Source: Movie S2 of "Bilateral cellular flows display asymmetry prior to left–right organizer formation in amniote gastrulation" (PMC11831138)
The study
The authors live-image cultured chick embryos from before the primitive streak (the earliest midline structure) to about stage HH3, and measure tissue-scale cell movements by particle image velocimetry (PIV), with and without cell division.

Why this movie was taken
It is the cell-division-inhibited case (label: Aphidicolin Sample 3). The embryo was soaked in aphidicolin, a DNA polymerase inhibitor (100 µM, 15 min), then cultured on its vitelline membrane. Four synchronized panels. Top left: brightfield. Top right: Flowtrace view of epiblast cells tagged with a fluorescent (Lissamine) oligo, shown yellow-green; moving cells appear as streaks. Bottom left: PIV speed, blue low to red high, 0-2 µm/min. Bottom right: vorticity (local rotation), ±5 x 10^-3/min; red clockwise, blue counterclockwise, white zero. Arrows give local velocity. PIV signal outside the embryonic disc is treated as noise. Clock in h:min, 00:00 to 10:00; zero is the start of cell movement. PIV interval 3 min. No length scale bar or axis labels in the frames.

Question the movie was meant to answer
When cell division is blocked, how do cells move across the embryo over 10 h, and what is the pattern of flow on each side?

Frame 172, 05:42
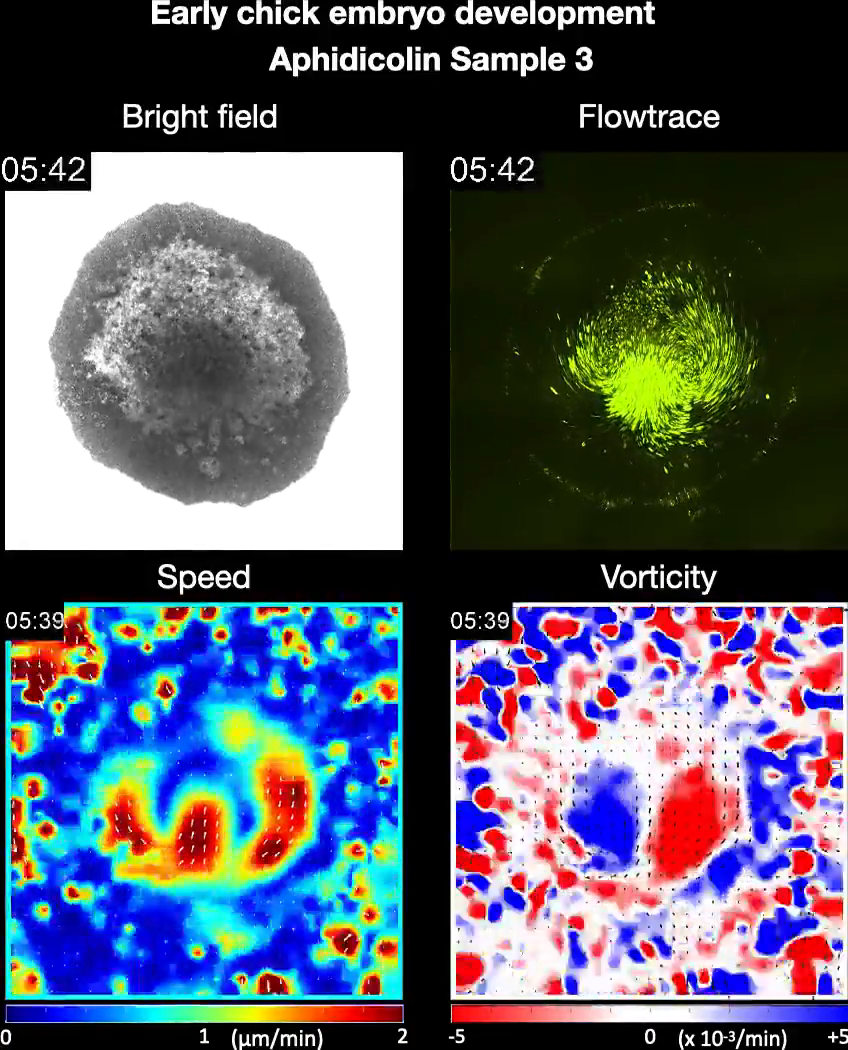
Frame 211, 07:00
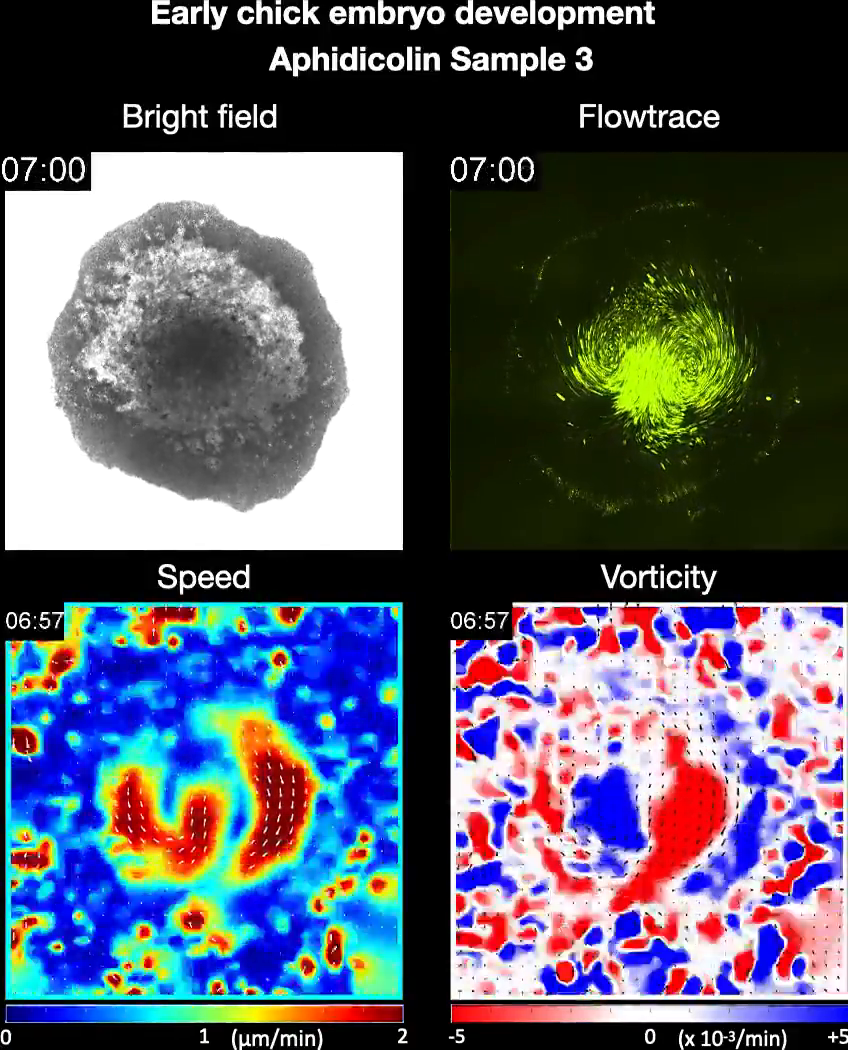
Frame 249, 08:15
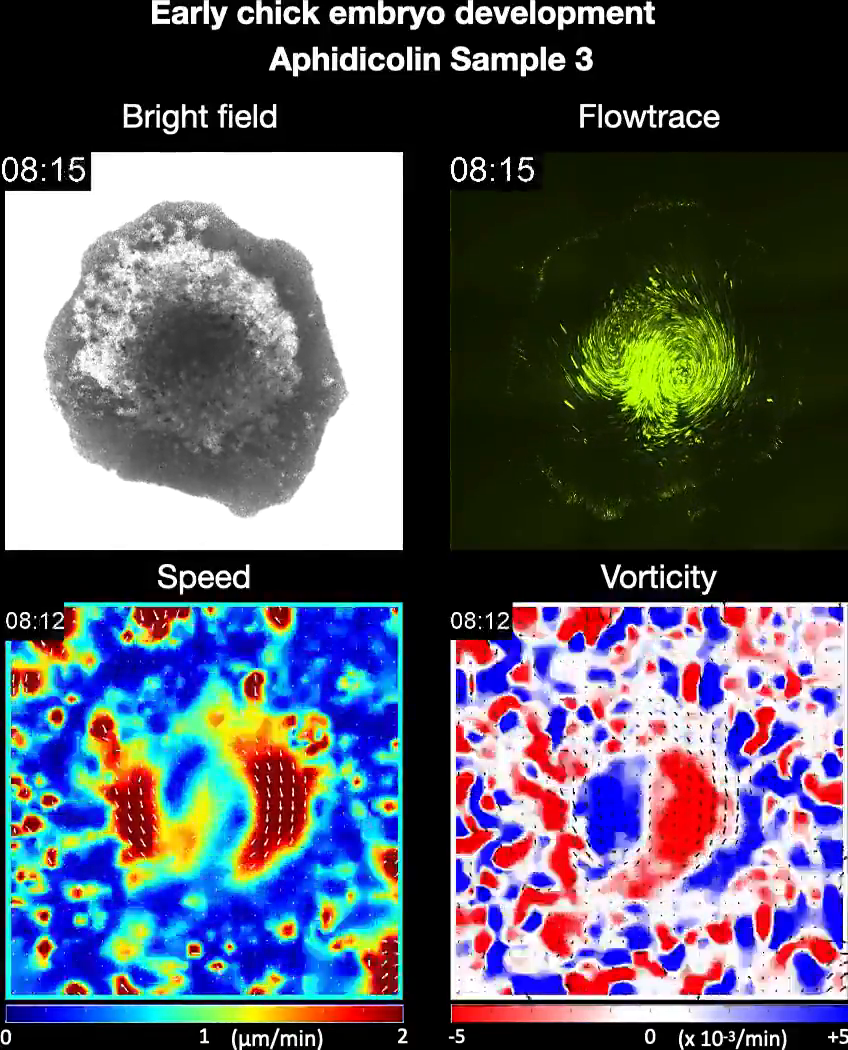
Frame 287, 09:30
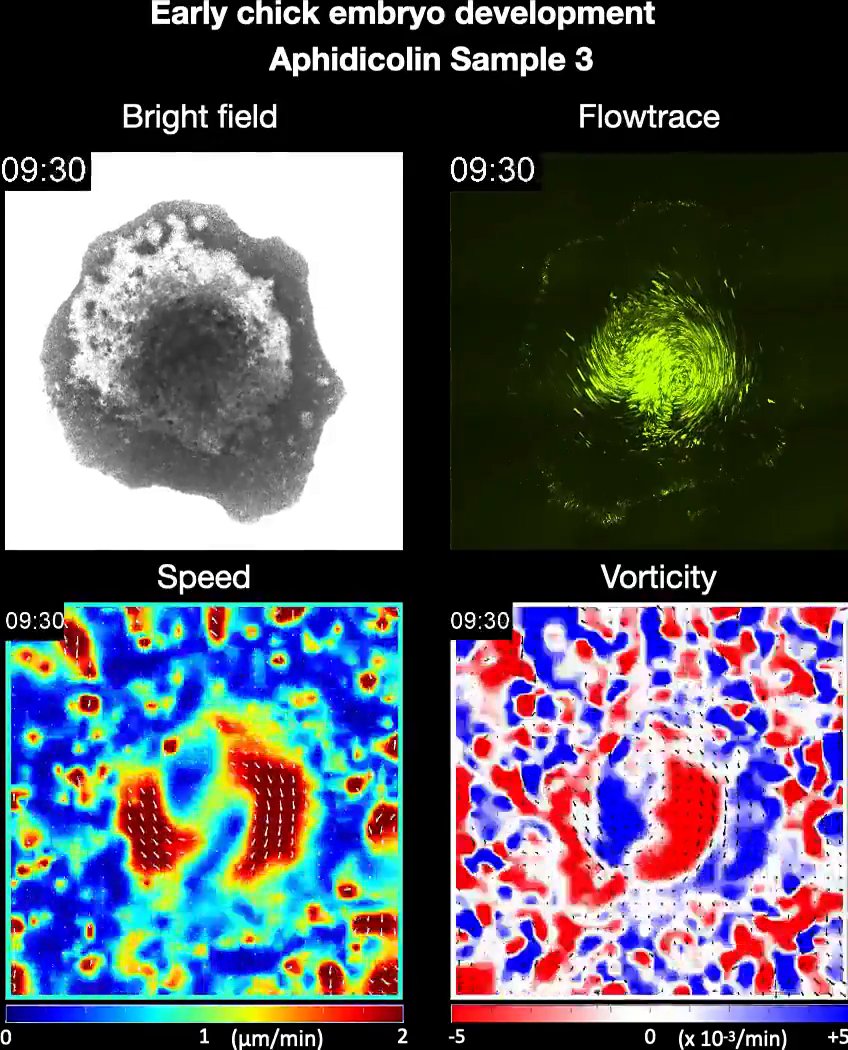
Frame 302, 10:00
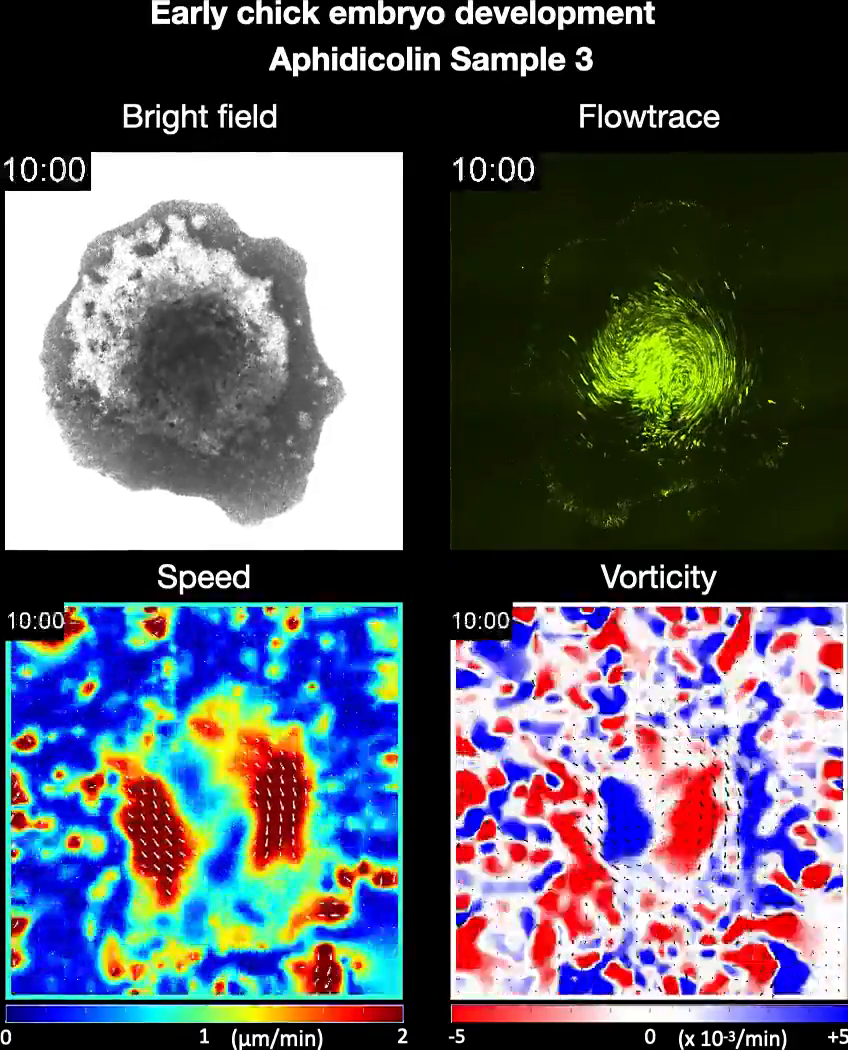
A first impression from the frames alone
The midline return flow weakens while both margins stay at or above the speed ceiling. Seen: the midline is near 2 µm/min at 06:48, near 1.2-1.3 by 08:12, and about 1 or below at 10:00, while both margins stay saturated apart from brief drops. Established: a two-dimensional sheet of constant area must return its inflow. Inference: the inflow may be absorbed by thickening, cell-area reduction or ingression, or returned over a wider, slower path. This could show that division-linked rearrangement is needed at the midline but not at the margin. An alternative is a small posterior drift of the whole disc, which would raise both margin speeds and lower the forward midline speed together. PIV could also under-read the densely tagged, thickened tissue.

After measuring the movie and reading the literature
Midline cell stream fades while sides stay fast
In one chick embryo with cell division blocked, the forward stream of cells up the middle fades after about 7 hours while the side streams stay fast; part of the fade may come from the inner sheet sliding backward as a whole, and one untreated embryo shows a similar, later fade.

In the chick epiblast, cells stream backward along both sides and forward up the middle, making two counter-rotating swirls. The first reader noticed that in this aphidicolin-treated embryo the middle stream fades after about 7 h while both sides stay fast. That is seen, in 1 of 1 aphidicolin movies. Decoded speed in a midline box falls from 1.54 to 0.82 µm/min between 6.5 and 10 h with both margins at the display ceiling. Velocities from the drawn arrows, which the colour ceiling does not cap, give a midline fall from 1.76 to 0.70, the right margin rising to 2.35 and the left staying at 1.4 or more.

The meaning is less certain. The reader proposed that inflow is absorbed at the midline, perhaps for want of division-linked rearrangement, or that drift is responsible. A growing in-plane sink is not seen: convergence falls as the stream fades. Translation has support. The inner disc's net velocity rises from 0.29 to 0.94 µm/min, and midline-to-margin shear, which a uniform shift cannot change, drops 16% against 60% for the raw midline.

Several measurements go against translation as the whole answer. Removing the outer-ring motion leaves a 47% midline fall. Outer spots barely move, the vorticity cores do not move posteriorly, and brightfield PIV, poor here, agrees on a posterior slide but gives the opposite sideways direction. The left vorticity region shrinks from 3925 to 2321 px. I therefore favour a mixture: some sheet translation plus a real weakening. Its cause is untested.

Division block is not shown to be the cause. In 1 of 1 controls the midline box falls from 1.97 to 1.11 between 8 and 10 h with margins saturated, though a streak is then visible, so the stages do not match.

The source paper plots the fade in Fig. 5A without describing it in the text I read, and reports a change to a single right vortex after 7 h. Closed streamlines depend on the frame. After 7 h the left vortex is closed in 0 of 3 hours in the fixed frame, 2 of 3 with ring motion removed and 3 of 3 with the disc mean removed; the last frame contains the flow itself. The paper's drift check covers controls only. The same group had reported shortened bilateral flow under aphidicolin.

Raw PIV fields from all four aphidicolin embryos, with fixed landmarks, would settle this.

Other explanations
1. Inflow absorbed by thickening, area loss or ingression. Against: in-plane convergence falls as the return stream fades, so a growing sink is not seen. For: convergence is present throughout, so a steady sink is allowed. No thickness or cell-area data. 0.15 as main cause.
2. Midline movement specifically needs cell division. Against: 1 of 1 controls shows the fall (box median 1.97 at 8 h to 1.11 at 10 h, margins 1.9-2.0; brightfield PIV midline 1.81 to about 1.1, margins steady). For: it starts about 1.5 h earlier under aphidicolin and no streak forms (Fig. 6G); the control fall coincides with a streak, so it may have another cause. Not stage-matched. 0.2.
3. Rigid whole-disc or stage drift. Against: outer spots near zero and edges deform unequally. 0.1 as whole cause.
4. Real weakening of the swirls with no important translation. For: shrinking vorticity regions, ring-frame fall of 47%, static cores. Against: shear falls only 16% while the right margin speeds up. 0.3.
5. PIV under-reading in dense tissue. Against: saturated label area falls from 1.9% to 1.0% of pixels. Focus and thickness not testable. 0.15 as a contributor.
6. Display ceiling: colour hides speeds above 2, but arrows show the margins do not slow with the midline.

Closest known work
Nearest: PMC11831138 (opened; source). Same embryo; plots the fade in Fig. 5A and interprets the change as transition to one right vortex. Left as new: only the frame-of-reference check and the convergence measurement on this one sample.
PMC11087055 (opened at passages; same group, eLife 2024): aphidicolin embryos keep polonaise movements 2.2 +/- 1.2 h against 6.5 +/- 1.2 h in controls (n = 4). Same: early loss of the bilateral pattern. Differs: no midline/margin comparison or frame correction in the passages read.
PMC7511600 (opened at passages; review): aphidicolin interferes with rotational flow and streak formation, attributed to lost fluidity. Differs: no midline-only loss in those passages.
PMC12137940 (opened at passages): contraction against epiboly shapes the flow; not division-blocked.
PMC10699781: search hit only, not opened.

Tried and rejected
PIV on raw Flowtrace: biased to zero, r = 0.34. PIV on newly brightened pixels: r = 0.34, only a secondary check; its midline fall is smaller. Brightfield PIV: good in the control (r = 0.80), poor in aphidicolin (r = 0.40), where its lateral drift has the opposite sign to the arrows. First PIV run gave no output. Arrow decoding failed in the control (r = 0.53 and an offset zero), so the drift-removal test was not run there. Outline centroid moves posterior and left but the edge deforms, so it is not a clean drift measure. First arrow windows truncated long arrows, corrected in a check at the cost of a lower r (0.75).

